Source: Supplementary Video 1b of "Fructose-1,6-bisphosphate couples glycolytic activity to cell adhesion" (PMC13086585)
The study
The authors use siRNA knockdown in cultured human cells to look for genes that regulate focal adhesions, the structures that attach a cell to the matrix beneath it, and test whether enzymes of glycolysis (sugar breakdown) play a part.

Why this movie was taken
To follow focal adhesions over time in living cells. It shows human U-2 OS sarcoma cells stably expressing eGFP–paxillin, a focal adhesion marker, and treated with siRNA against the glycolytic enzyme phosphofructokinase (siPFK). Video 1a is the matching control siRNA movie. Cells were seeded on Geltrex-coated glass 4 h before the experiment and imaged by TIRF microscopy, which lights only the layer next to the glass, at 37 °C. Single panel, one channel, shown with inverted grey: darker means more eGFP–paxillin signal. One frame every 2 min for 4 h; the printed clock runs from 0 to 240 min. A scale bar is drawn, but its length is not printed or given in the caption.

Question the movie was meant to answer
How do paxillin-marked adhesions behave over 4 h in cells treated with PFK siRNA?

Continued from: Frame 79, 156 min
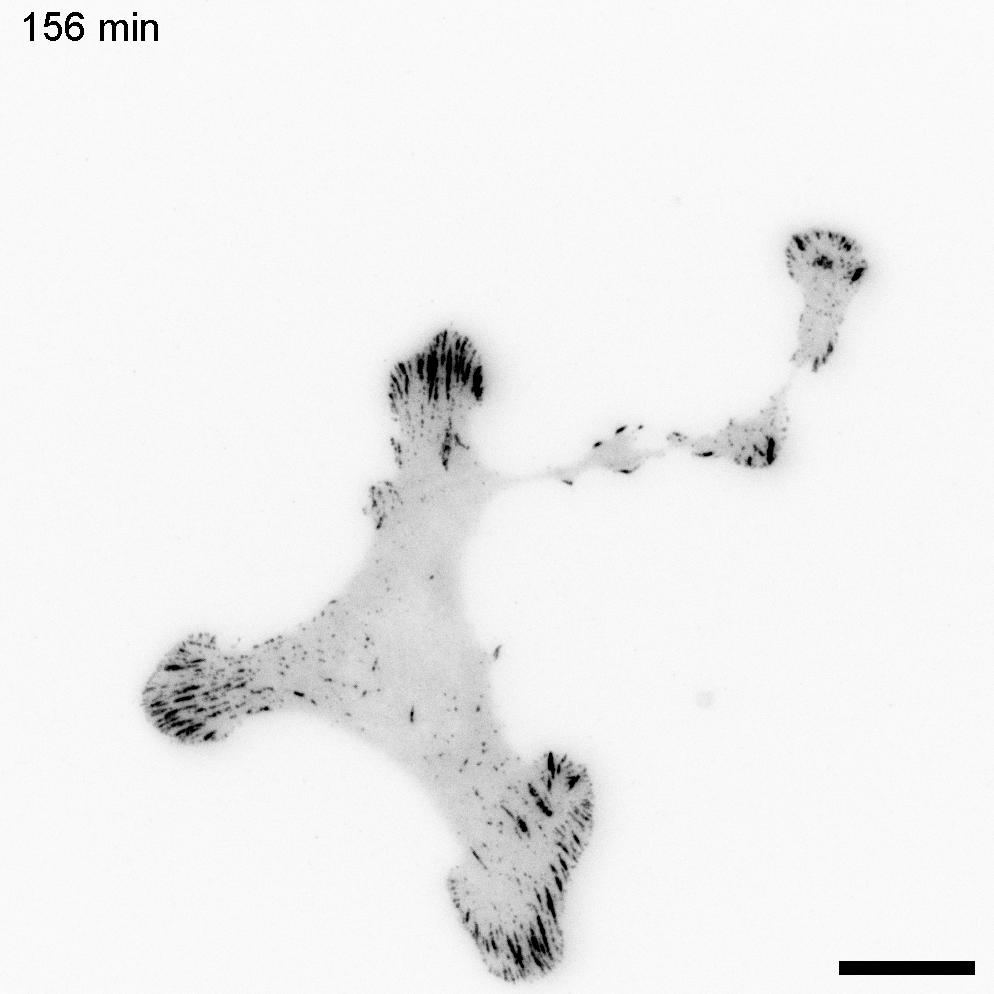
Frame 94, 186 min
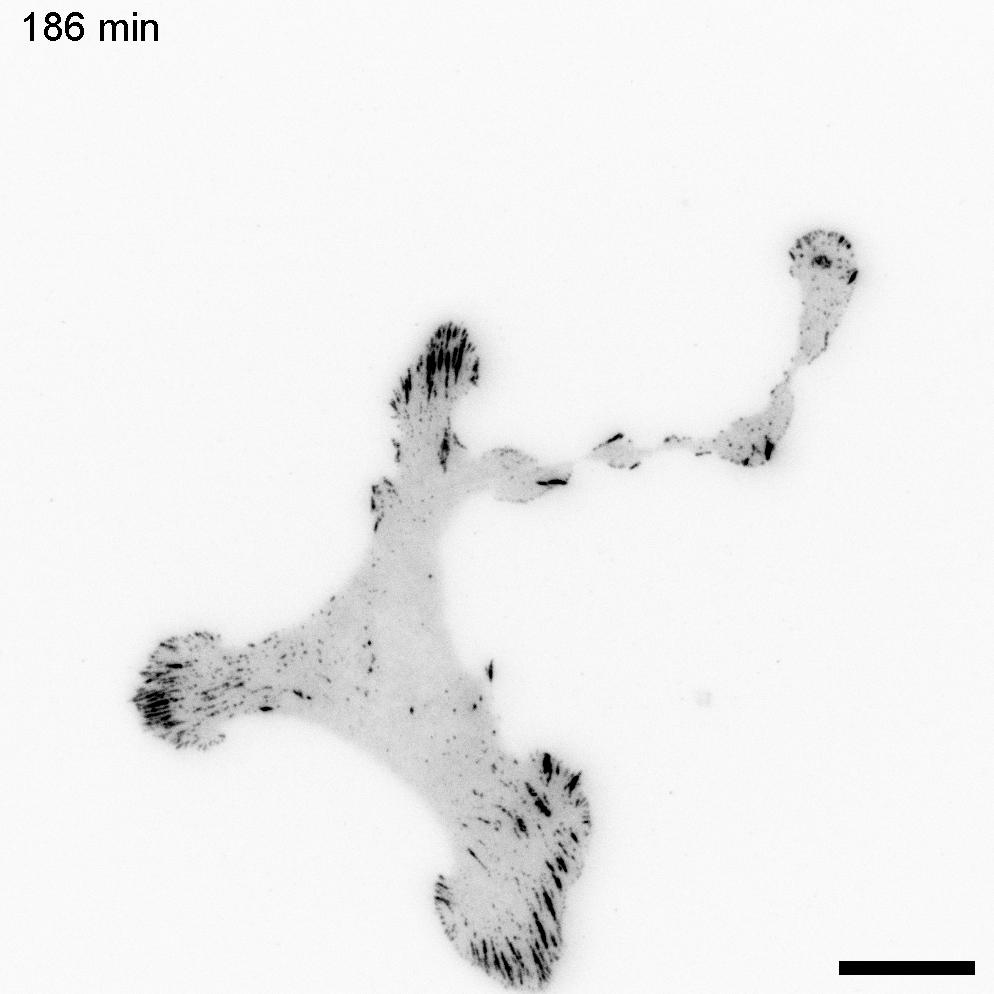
The cell is rebuilding the link it had nearly lost. On the thin stalk beside the body, one small adhesion elongates faintly from about 166 min, and a chain of puncta extends from it toward the body. Membrane spreads around those puncta from about 178 min and forms a pad by 186 min; only as the pad reaches it, from about 184 min, does the adhesion thicken abruptly into a plaque. The stalk adhesion and puncta probably gave the membrane a foothold, and the spreading pad then brought the actin and load that made the adhesion grow. The neighbouring anchor also spreads along the thread toward the far tip, whose neck-end adhesions weaken. This renewed spreading argues against complete severing.

The left lobe gathers its streaks into a dense front row by about 172 min, while those behind thin; a lower-flank margin with fine adhesions then spreads. The upper lobe instead narrows and loses flank plaques by 186 min. The lower lobe extends its outer flank, retains its inner streaks and pushes its front to the limit of the imaged field.

The concave edge draws farther inward. Its isolated adhesion now thickens and, from about 158 min, shifts gradually toward the lower lobe, probably sliding by assembling at one end and disassembling at the other under tension.

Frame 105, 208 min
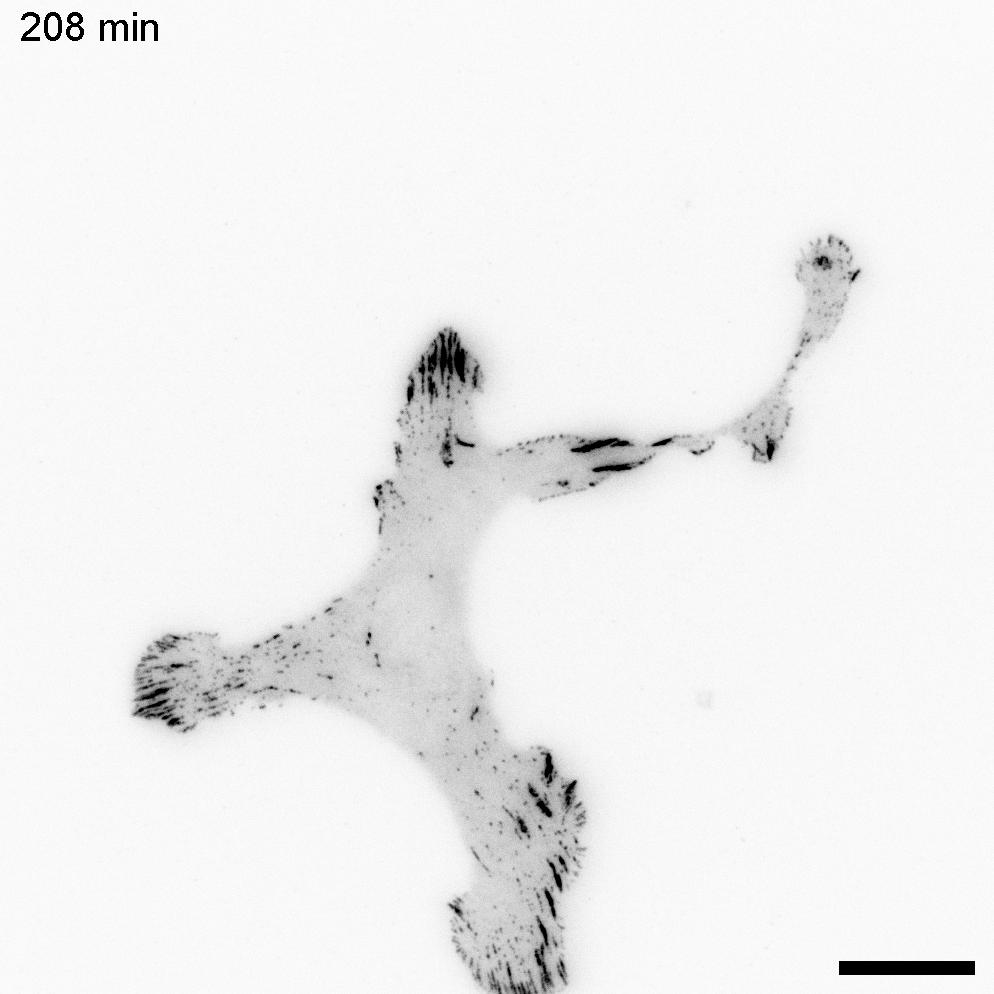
The cell is rebuilding its stalk into a broad extension by passing its grip outward from one adhesion to the next. Membrane from the pad beside the body joins the next island by about 194 min. Two adhesions there elongate along the stalk and by 200 min are among the cell's largest; the pad's original adhesion stays large until about 200 min, then shrinks to a remnant by 208 min. Another then lengthens farther out. Alignment with the stalk suggests tension-driven growth, and spreading probably relieves load on the older site. PFK siRNA thus leaves rapid maturation and disassembly possible here.

The concave edge reverses its withdrawal beside the stalk, bulging outward as the extension widens. Its sliding adhesion shrinks from about 190 min and is nearly gone by 208 min, so that hold was temporary. Farther out, the neighbouring anchor contracts around its plaques and the far tip narrows, losing adhesions.

The left lobe's lower-flank margin fails and its dense row opens into streaks; the upper lobe tapers around retained plaques. The lower lobe's inner flank retracts while fine radial adhesions line its outer margin; its front now lies beyond the imaged field, so adhesions there cannot be followed.

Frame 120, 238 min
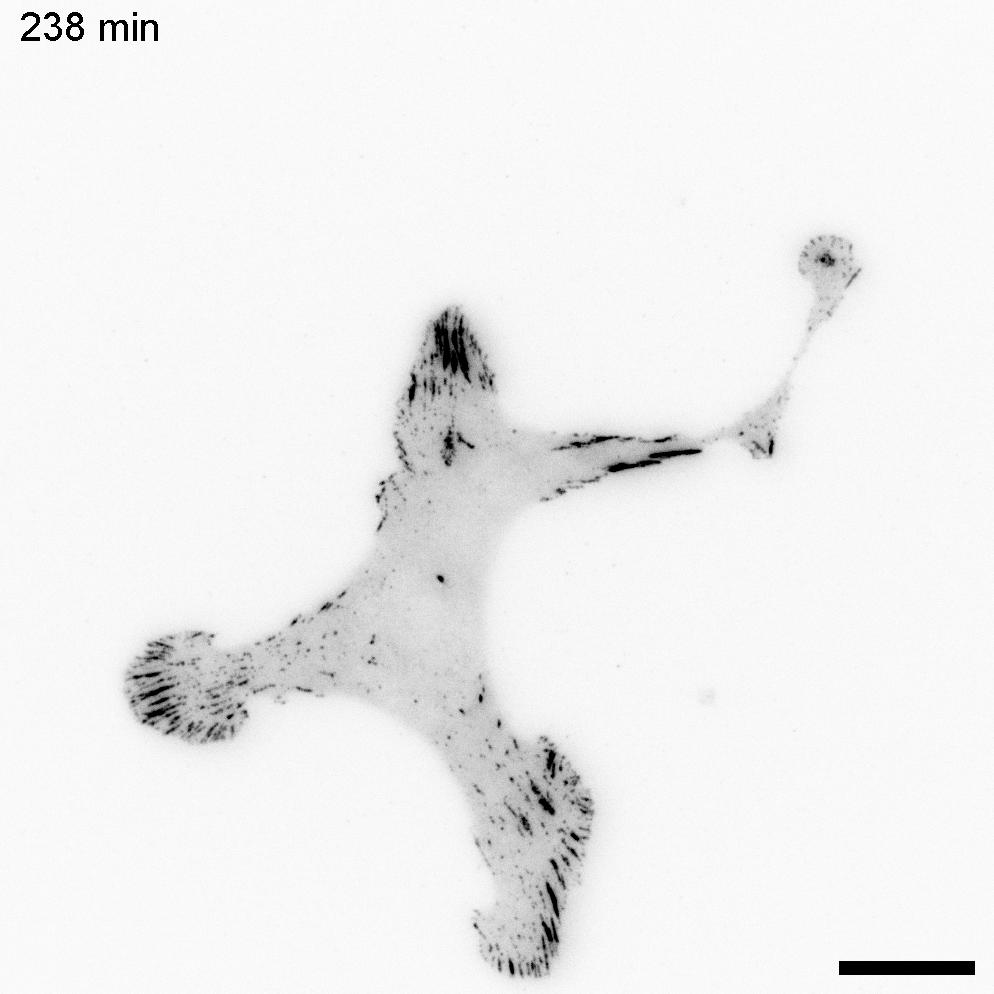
The cell is consolidating its rebuilt extension into a narrow, strongly anchored wedge. Adhesions farther out lengthen from about 212 min, and by 224 min the extension's lower edge carries two long plaques pointing along it; both persist, while the upper-edge plaques thin by 238 min. Contractile load has probably shifted to the lower edge. Beyond the wedge, the links to the neighbouring anchor and far tip thin, and the far tip rounds into a small pad, so this outer region remains weakly connected.

The left lobe respreads its failed lower flank by 224 min and fills it with radial adhesions. The upper lobe regains its flank and edges forward around persistent plaques. The lower lobe instead withdraws its front and inner flank, keeping its inner streaks and lining its outer margin.

After PFK siRNA, adhesions in this cell still assemble, mature and disassemble to the end; whether their lifetimes or sizes are altered requires quantification against movie 1a.

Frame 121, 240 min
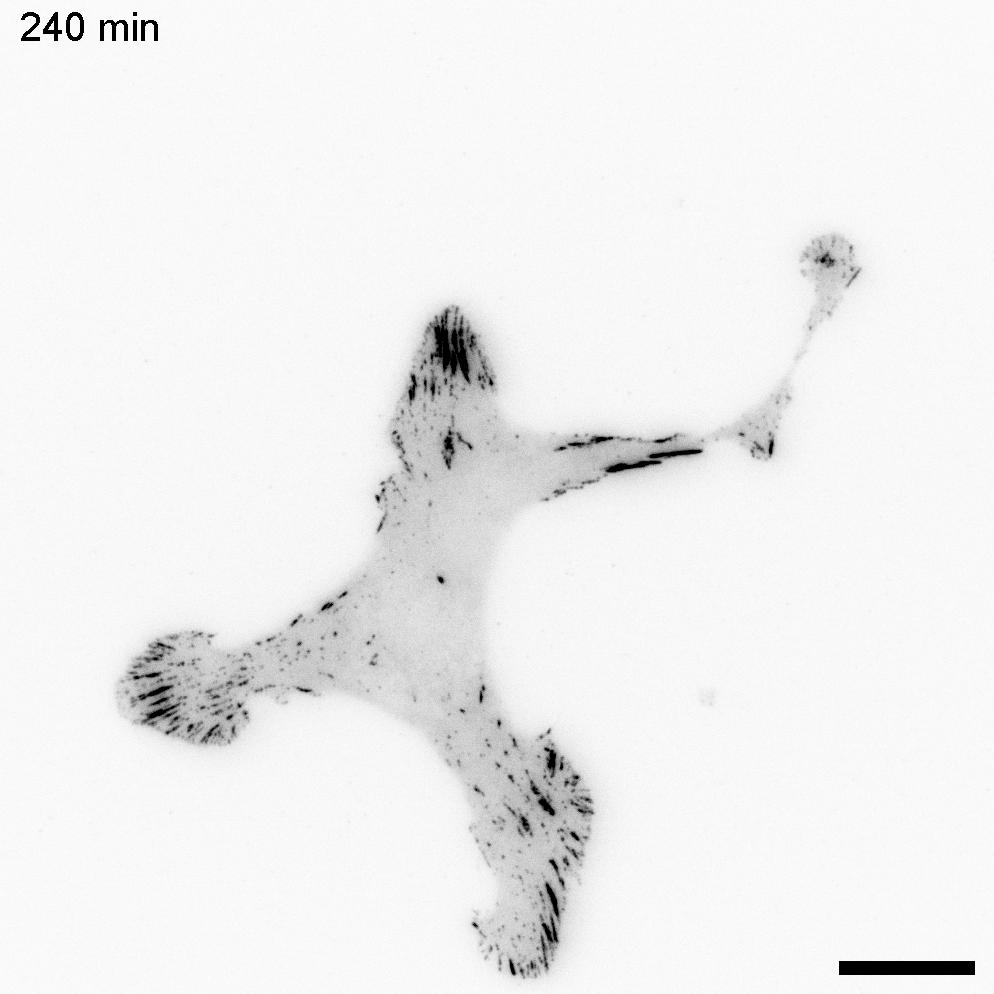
The left lobe begins another protrusion in the final 2 min: its outer edge moves forward as a thin margin with only faint, fine paxillin spots, while the plaques behind it stay in place. Actin polymerisation is probably pushing the membrane ahead of these plaques, with new adhesions just starting to form. Because this is the last frame, the movie cannot show whether they will mature or the margin will fail, as others have.

The upper lobe's thick plaques and the wedge's two long lower-edge plaques persist, and the lower lobe and thin outer links barely change. Two minutes is short for mature adhesions to turn over, so their persistence says little about PFK. Still, the cell ends the 4 h able to start protrusions while holding older anchors.

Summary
This U-2 OS cell spreads between separate anchors, where integrin adhesions couple matrix to actin, and myosin tension probably shapes the concave edges. At 0 min, eGFP–paxillin marks dense plaques at the lobe tips. The lobes then remodel largely independently. The lower lobe advances in steps until its front leaves the imaged field (mostly out of view from about 186 to 222 min), then withdraws by 238 min. The upper lobe advances in steps from about 26 min and the left lobe from about 96 min. Fine adhesions repeatedly form at new margins; some lengthen into plaques, while others vanish as the margin fails. The far lobe loses adhesions and collapses by 90 min, and its link thins into islands and threads by 156 min. From about 180 min, after membrane respreads on the stalk, adhesions along it strengthen in succession, and by 224 min the cell has built a wedge with two long plaques. At 240 min the wedge and three main lobes still anchor the body, with the far tip weakly connected.

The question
After PFK siRNA, adhesions in this cell still assemble, mature, slide and disassemble throughout 4 h. Fine adhesions grow within roughly 10–20 min (upper lobe, 34–46 min; left lobe, 98–112 min), and the stalk's pad adhesion, large until about 200 min, shrinks to a remnant by 208 min, yet some inner adhesions last for hours. The control cell of movie 1a also cycles through protrusion, adhesion growth and retraction, but it is broadly spread, covering about 2.1–2.4 times the area if the two scale bars mean the same length, and has about 165–255 separable adhesions against about 55–105 here. Adhesions cover a similar share of both cells, 10–14%. About 65% of adhesion area is still occupied 20 min later here, against about 44% in the control cell, which hints at slower turnover; the crowded plaques, which merge when counted and overlap more by chance, could contribute. With one cell each, and another control cell (movie 2a) intermediate in area, these differences cannot be assigned to PFK; many tracked cells are needed. Knockdown level, ATP and myosin activity are not shown either.

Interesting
First, streaks inside the lower lobe keep nearly the same sites from about 22 to 240 min while frontal adhesions turn over, and the base of the upper lobe keeps paxillin at the site of an original plaque while its front moves on. They could be maturing toward fibrillar adhesions, whose paxillin content varies with cell type and matrix (PMC8007706). Persistence is clear; identity is uncertain. Staining for tensin-1 and α5β1 integrin, plus paxillin FRAP, would test this.

Second, the ring-like patch in the far lobe, an irregular arc of puncta, stays in place for 4 h with nearly the same outline, weakening only late, while the surrounding lobe collapses. It might be a podosome-like structure or paxillin bound to a local matrix defect. I am confident it is long-lived but not of what it is; cortactin, Tks5 and F-actin imaging, with labelled matrix, would help.

Third, the stalk's adhesions strengthen in succession outward from about 180 to 224 min, the first thickening only once spreading membrane reaches it. Load may pass from one to the next, with moderate confidence. Traction force microscopy, a vinculin tension sensor and acute myosin inhibition could test this, in control and siPFK cells.

